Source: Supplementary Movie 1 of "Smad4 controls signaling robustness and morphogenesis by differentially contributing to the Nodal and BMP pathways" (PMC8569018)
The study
The authors delete the gene smad4a, which encodes a transcriptional effector of the TGF-β family pathways, in zebrafish, and test what this does to signaling by the morphogens BMP and Nodal, to embryo patterning and to embryo shape.

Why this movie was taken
It is the wild-type reference for global developmental dynamics, to be set beside a matching movie of embryos lacking both maternal and zygotic smad4a. This file shows a wild-type embryo only. PSmOrange mRNA was injected at the one-cell stage, so nuclei are labeled mosaically (not every nucleus is bright); the signal is shown in grey on black. Each frame is a rendering of 3D data from a MuVi-SPIM light-sheet microscope. There is a single panel. Imaging starts at mid gastrulation, with one time point every 5 min; the printed clock (h:min:s) runs from 0:00:00 to 11:35:00. Scale bar 100 µm. The viewing orientation is not stated.

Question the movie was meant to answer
How do the distribution of labeled nuclei and the overall shape of a wild-type embryo change over time from mid gastrulation onward?

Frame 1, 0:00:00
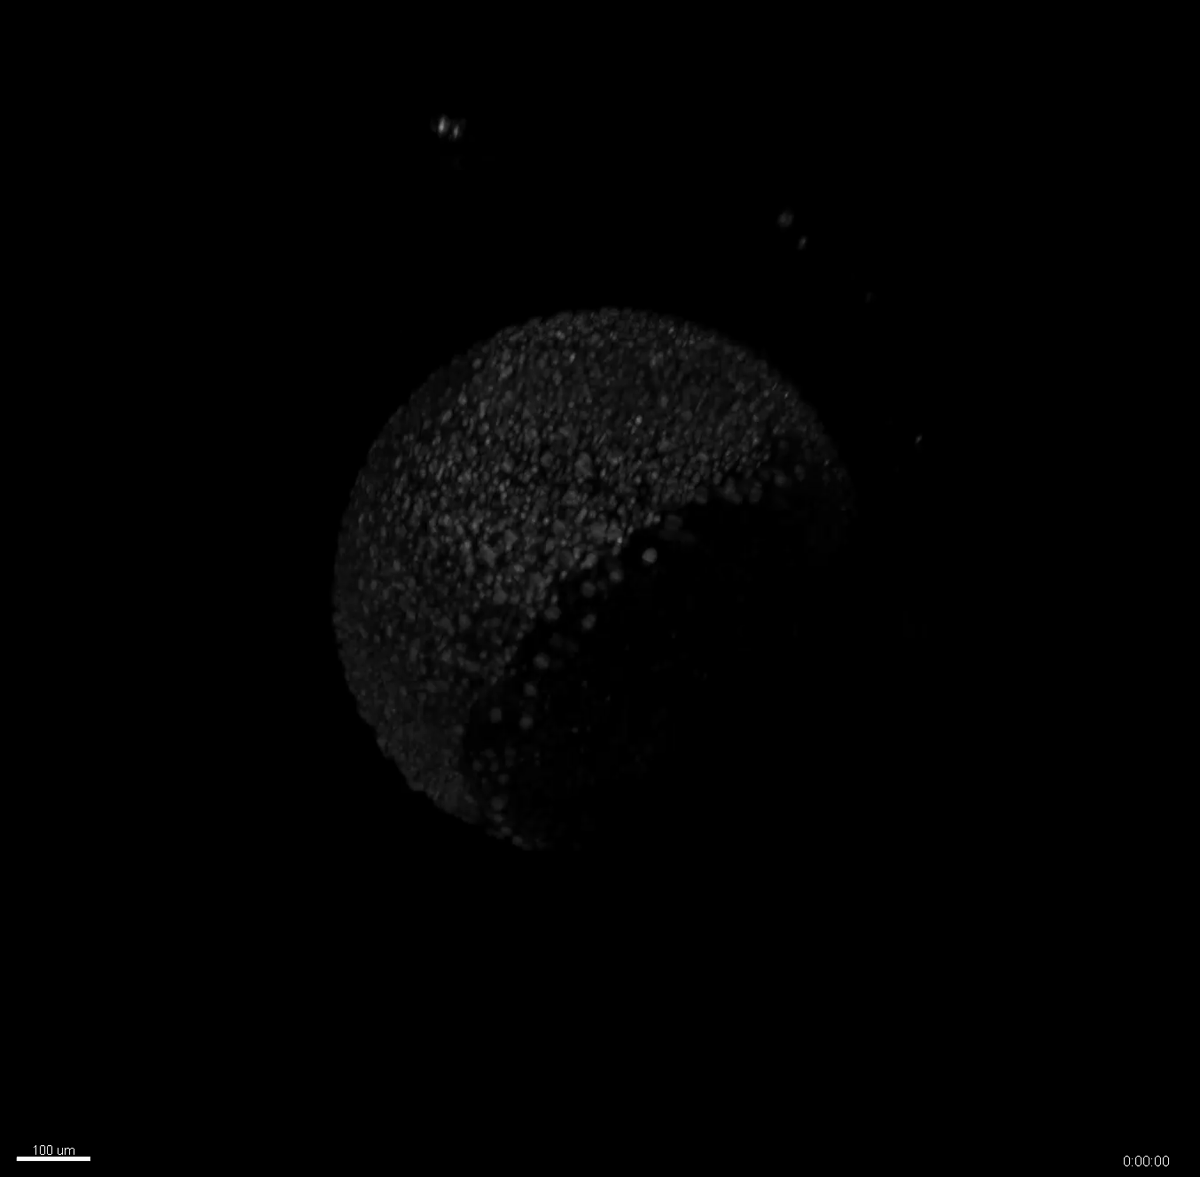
The embryo is a mid-gastrula in which a cap of blastoderm is spreading over one large yolk cell. From other zebrafish work, the blastoderm has deep cells that form the germ layers, a thin enveloping layer over them, and a yolk syncytial layer beneath that helps pull the tissue toward the vegetal pole (epiboly). Meanwhile, mesendoderm internalizes at the margin, and convergence and extension gather cells dorsally and lengthen the head-to-tail axis. Nodal induces mesendoderm and BMP patterns the dorsoventral axis, both acting through Smad complexes that can include Smad4. This wild-type embryo sets the normal course of movement and shape against which loss of smad4a will be judged.

Here epiboly is incomplete: densely packed PSmOrange-labeled nuclei cover the animal side of a sphere roughly 750 µm across and stop at a distinct margin, beyond which the yolk is still largely free of labeled nuclei. A sparse row of larger, rounder nuclei lies just ahead of that margin; they probably belong to the yolk syncytial layer or the leading enveloping layer, which a nuclear label alone cannot separate. No thickened body axis is evident on this side, so dorsal and ventral cannot yet be assigned. Because labeling is mosaic, dim patches need not be cell-poor.

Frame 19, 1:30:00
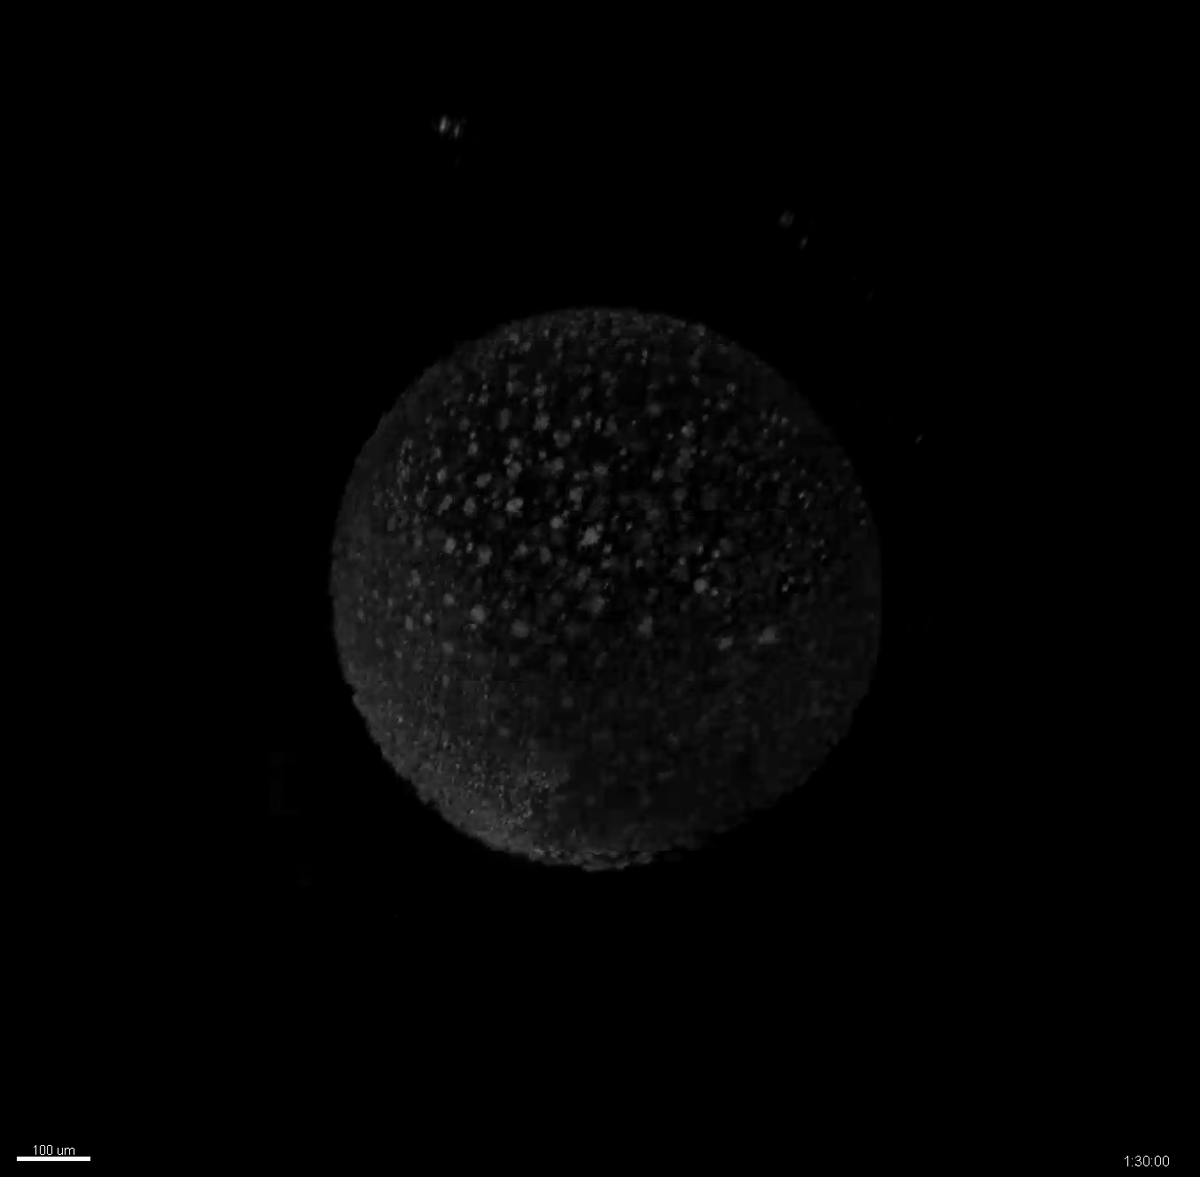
The blastoderm continues epiboly, and by now it covers nearly all the yolk on this side, but the embryo also rolls as it does so. Its margin sweeps vegetalward by about 260 µm in projection in the first hour and is passing out of view by 1:15; blastopore closure itself cannot be seen. Nuclei well away from the margin, toward the animal side, slide the same way nearly as fast as nuclei close to it, and between 1:00 and 1:15 the whole visible surface speeds up and veers together. Epiboly alone should move marginal cells most, so whole-embryo turning probably accounts for part of the sweep and this distance is not an epiboly rate. The sphere keeps a diameter of about 750 µm, so the tissue spreads without enlarging the embryo. The large nuclei stay just ahead of the dense margin, as expected if the yolk syncytial or enveloping layer leads; in other zebrafish work, a contractile actomyosin band in the yolk syncytial layer pulls this edge [PMC12912265].

After 1:00 the labeled population on this face looks sparser, with scattered large nuclei toward the animal side and finer, denser nuclei at one flank. Deep cells may be leaving this face by convergence, rolling may bring a thinner region into view, and image quality contributes. No axis is yet distinct, so the dense flank is only tentatively dorsal or posterior.

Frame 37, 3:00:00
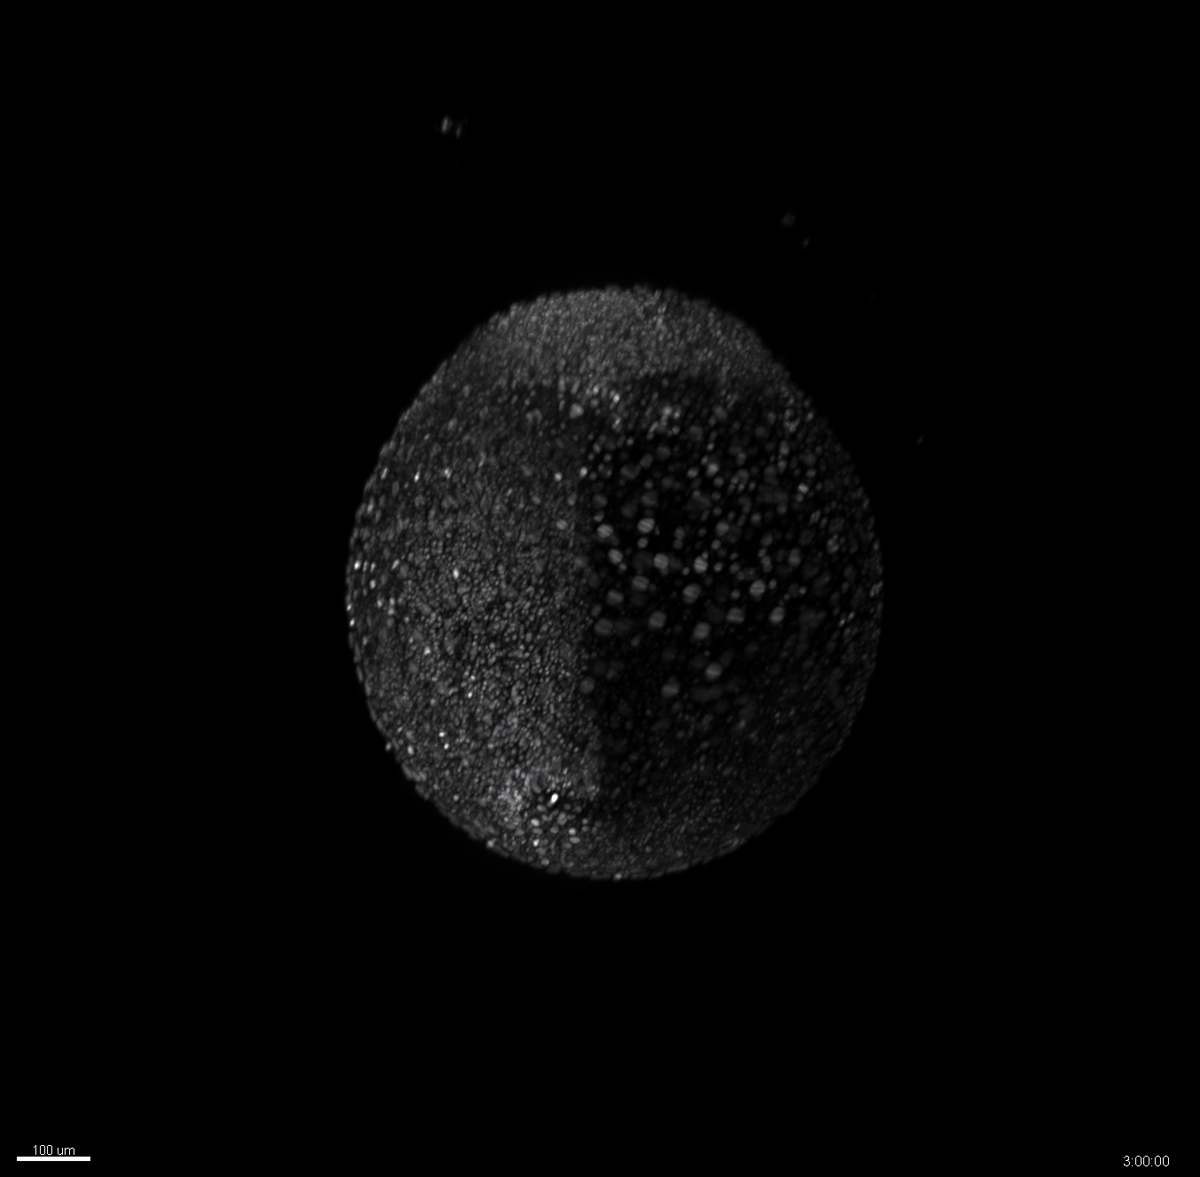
The embryo is moving from late gastrulation into axis building: tissue collects at the animal end, probably as the future head. From about 2:15 a dense cap of nuclei thickens there and bulges from the yolk. The embryo changes from nearly round to slightly oval, about 820 by 740 µm, as expected when convergence and extension narrow and lengthen the axis.

Near the vegetal end, a nucleus-poor gap at least 100 µm wide shows from about 2:05, shrinks, and is filled by larger bright nuclei at 3:00. This is probably the blastopore closing around the last yolk, although a fusion defect could contribute.

A dense sheet of fine nuclei now occupies one half of the view and large, spaced nuclei the other, with a straight edge between them. The two halves move against each other: the spaced nuclei keep drifting vegetalward and toward the edge as the earlier surface did, while the dense sheet moves the opposite way across the embryo. They therefore probably belong to opposite faces of the embryo shown side by side, with the dense sheet on the dorsal or posterior side and the spaced nuclei, probably enveloping-layer or yolk syncytial, over cell-poor, perhaps ventral, yolk. Convergence toward a midline could explain part of the opposed motion, but not the abrupt one-sided change in cell density. The straight edge need not be a tissue border.

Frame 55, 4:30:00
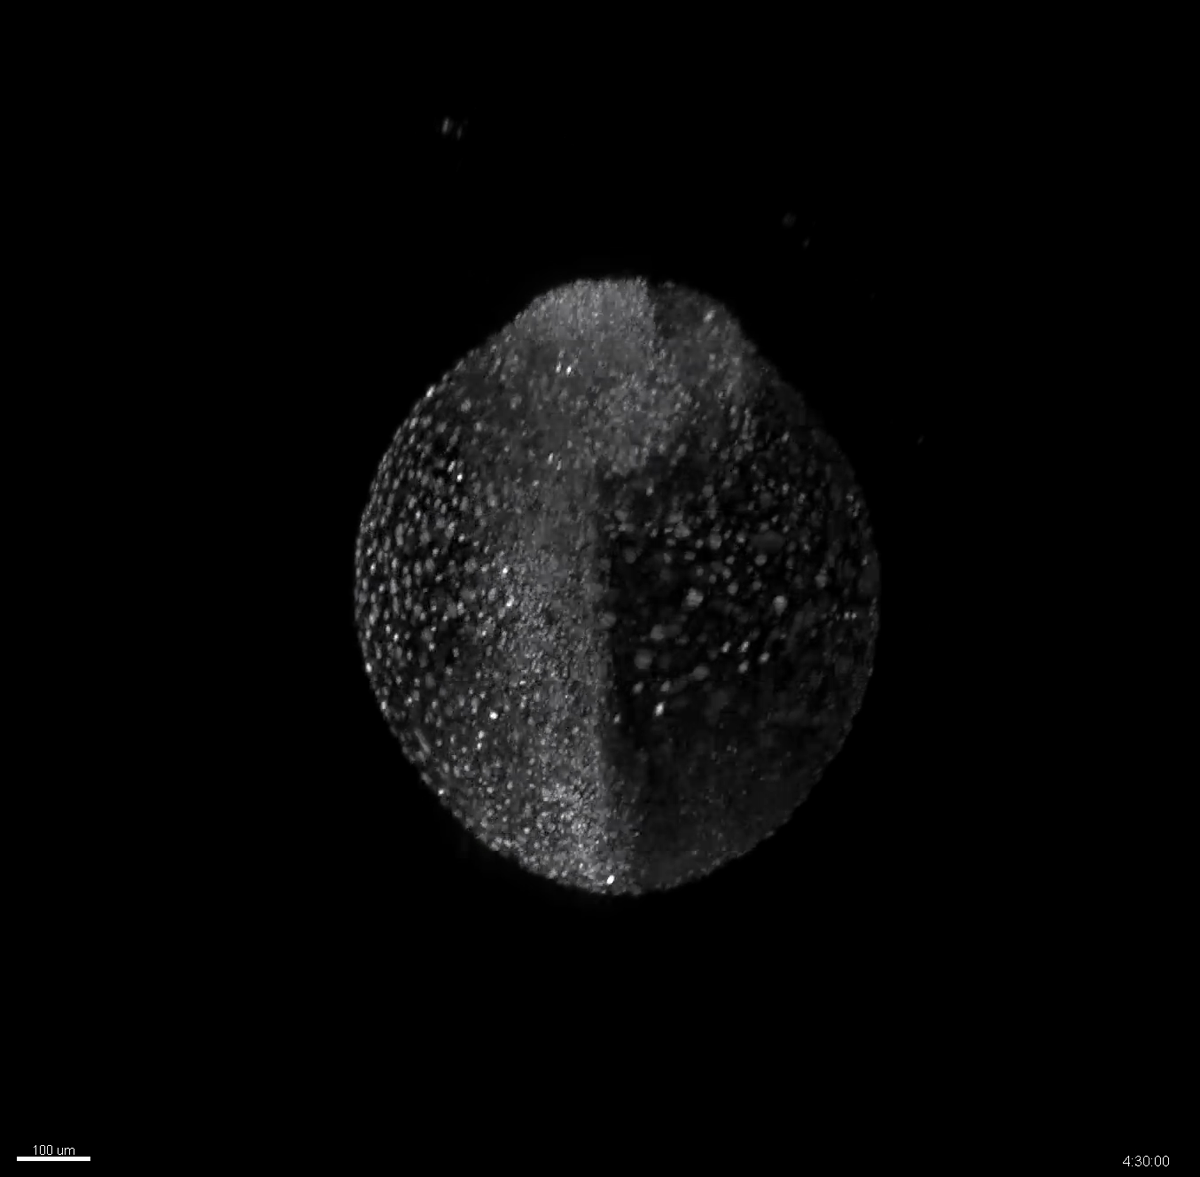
The embryo is converging its deep cells into a body axis. The dense sheet of fine nuclei on one flank, which reached almost to the embryo's edge at 3:00, narrows steadily to a band roughly 160 µm wide between the head-forming cap and the vegetal end. Its outer border retreats and leaves spaced, larger nuclei, probably enveloping-layer or yolk syncytial nuclei over thinly covered yolk. The band is therefore probably the dorsal axis, with deep cells leaving the lateral side by mediolateral movement and intercalation, although single cells cannot be followed here; in other wild-type embryos, dorsal compaction narrows to the body axis as segmentation begins [PMC8481280]. Its inner edge stays straight, shifting only about 25 µm, and at first still separates tissues moving in opposite directions, so it is probably where the view changes from one face of the embryo to the other, and the axis may be wider than it looks.

The cap narrows into a distinct bulge, the presumptive head. At the other end, the brightest nuclei at the presumed closure site shift about 135 µm away from the head, consistent with a tailbud carried by axis extension, though some whole-embryo rotation could contribute. The embryo lengthens slightly, to about 855 by 720 µm.

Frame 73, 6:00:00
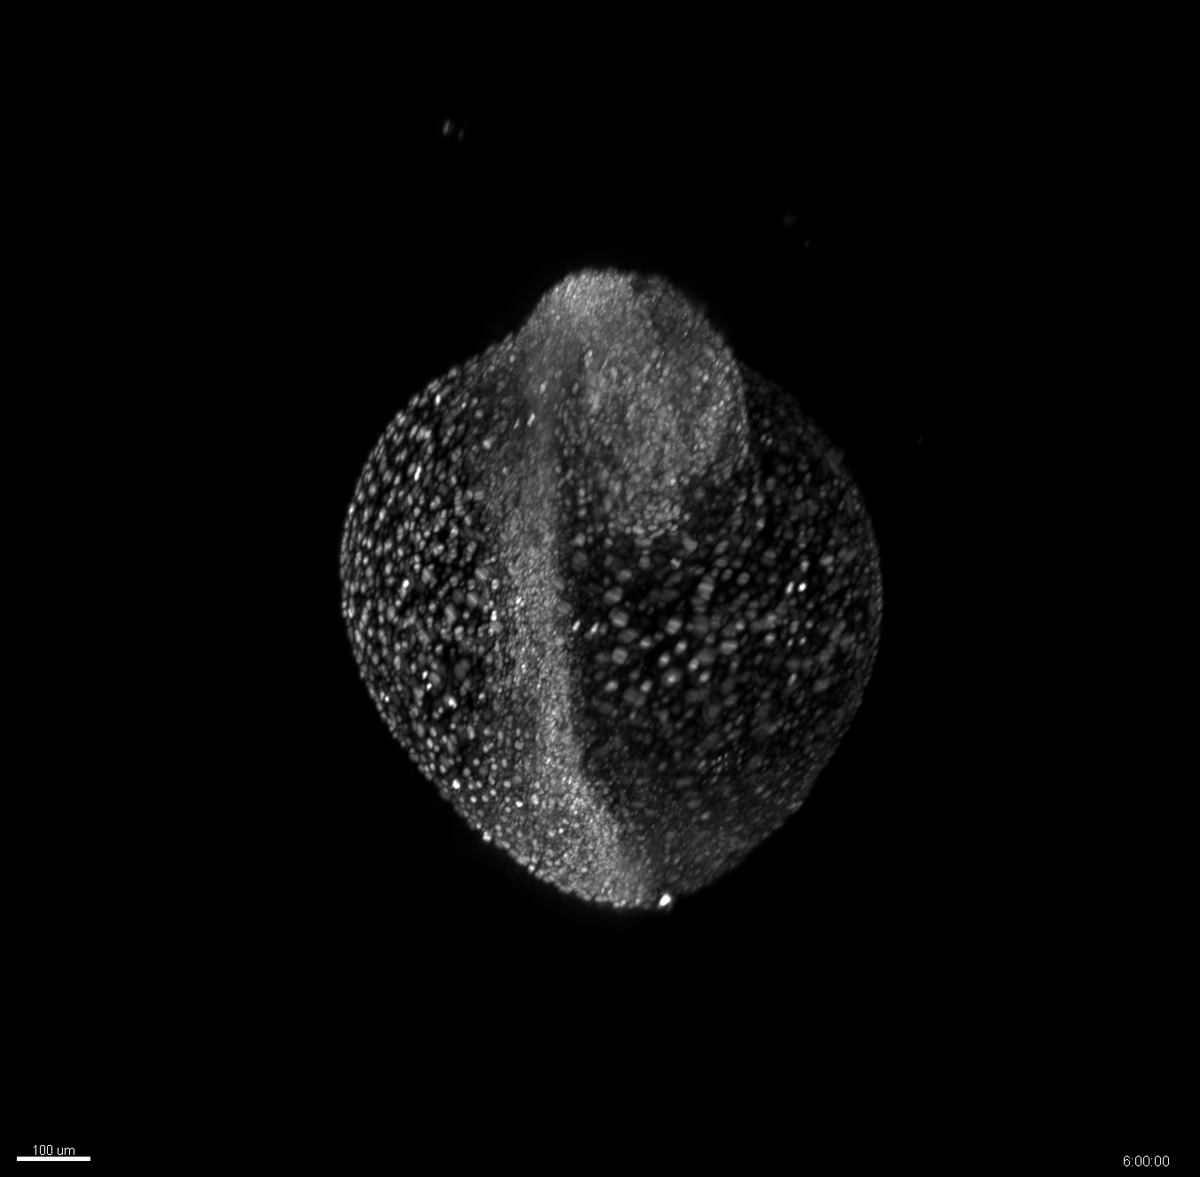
The embryo is still compacting its deep cells into a narrow axis while the head rises from the yolk. At mid-trunk the dense band thins from about 160 to 80 µm and widens again toward the tail end, as expected if convergence and intercalation are furthest along in the trunk while the tailbud keeps a broader cell supply. Spaced, large nuclei now flank the band on both sides, probably enveloping-layer or yolk syncytial nuclei over yolk that deep cells have left.

The band's inner edge shifts about 45 µm at mid-trunk and curves toward the tail, so it now follows the axis more than a fixed seam in the view. Beyond it near the tail, fine nuclei continue dimly, so the posterior axis probably extends further than its bright part.

The head gains a clear contour, and a dense lobe advances roughly 90 µm over the yolk; this is probably the anterior head, possibly including the polster. The brightest nuclei at the presumed tailbud move about 80 µm, mostly by 5:15, then nearly stop. The tail end tapers and the embryo reaches about 890 by 750 µm. Somite boundaries are not resolved.

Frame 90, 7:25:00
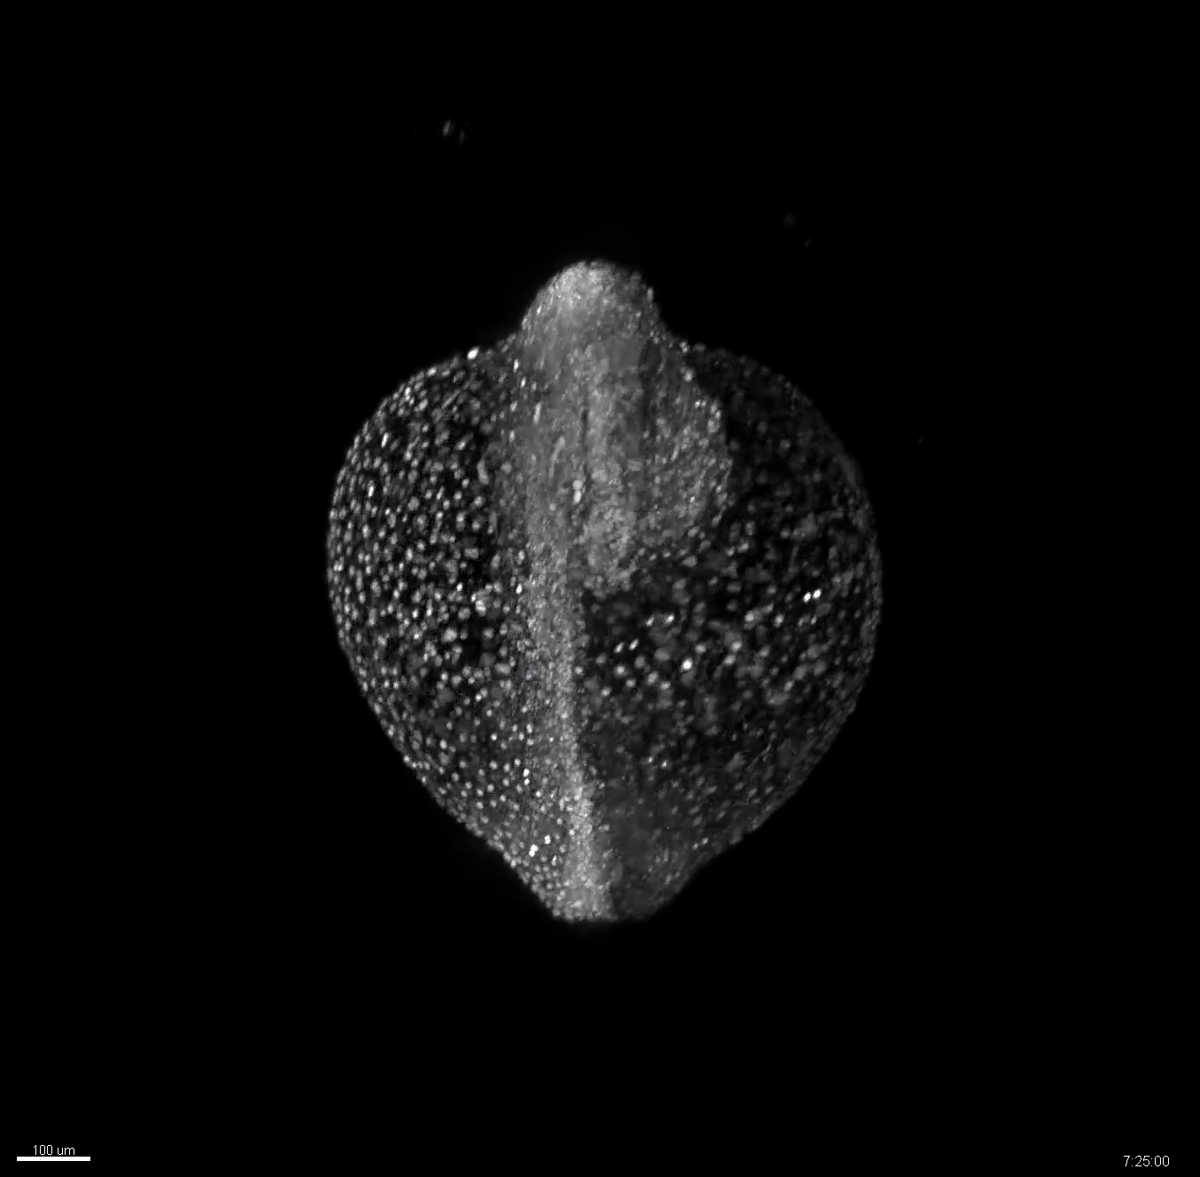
The embryo is shaping its head, while convergence in the tail end catches up with the trunk. The head bulge narrows from about 260 to 185 µm, probably as neural tissue gathers into a keel. The anterior lobe advances roughly 60 µm over the yolk, mostly by 6:45, then nearly stops as it reorganizes into a dense core with broader tissue beside it. From about 7:10 a dark cleft is clear along this core. It may mark the brain midline or the base of an optic vesicle, but nuclei alone cannot decide.

The lobe now overlaps the trunk band, and the two slide in opposite directions along the axis although they lie side by side. They therefore probably lie on opposite faces of the yolk, with the axis arching over the animal pole.

Posteriorly, the band narrows and straightens, and the embryo's flanks turn concave around a blunt tip, consistent with a compacting tailbud. The bright nuclei there drift back about 35 µm and leave view by 7:10, so slight rotation may contribute. The embryo lengthens to about 920 µm; somites remain unresolved.

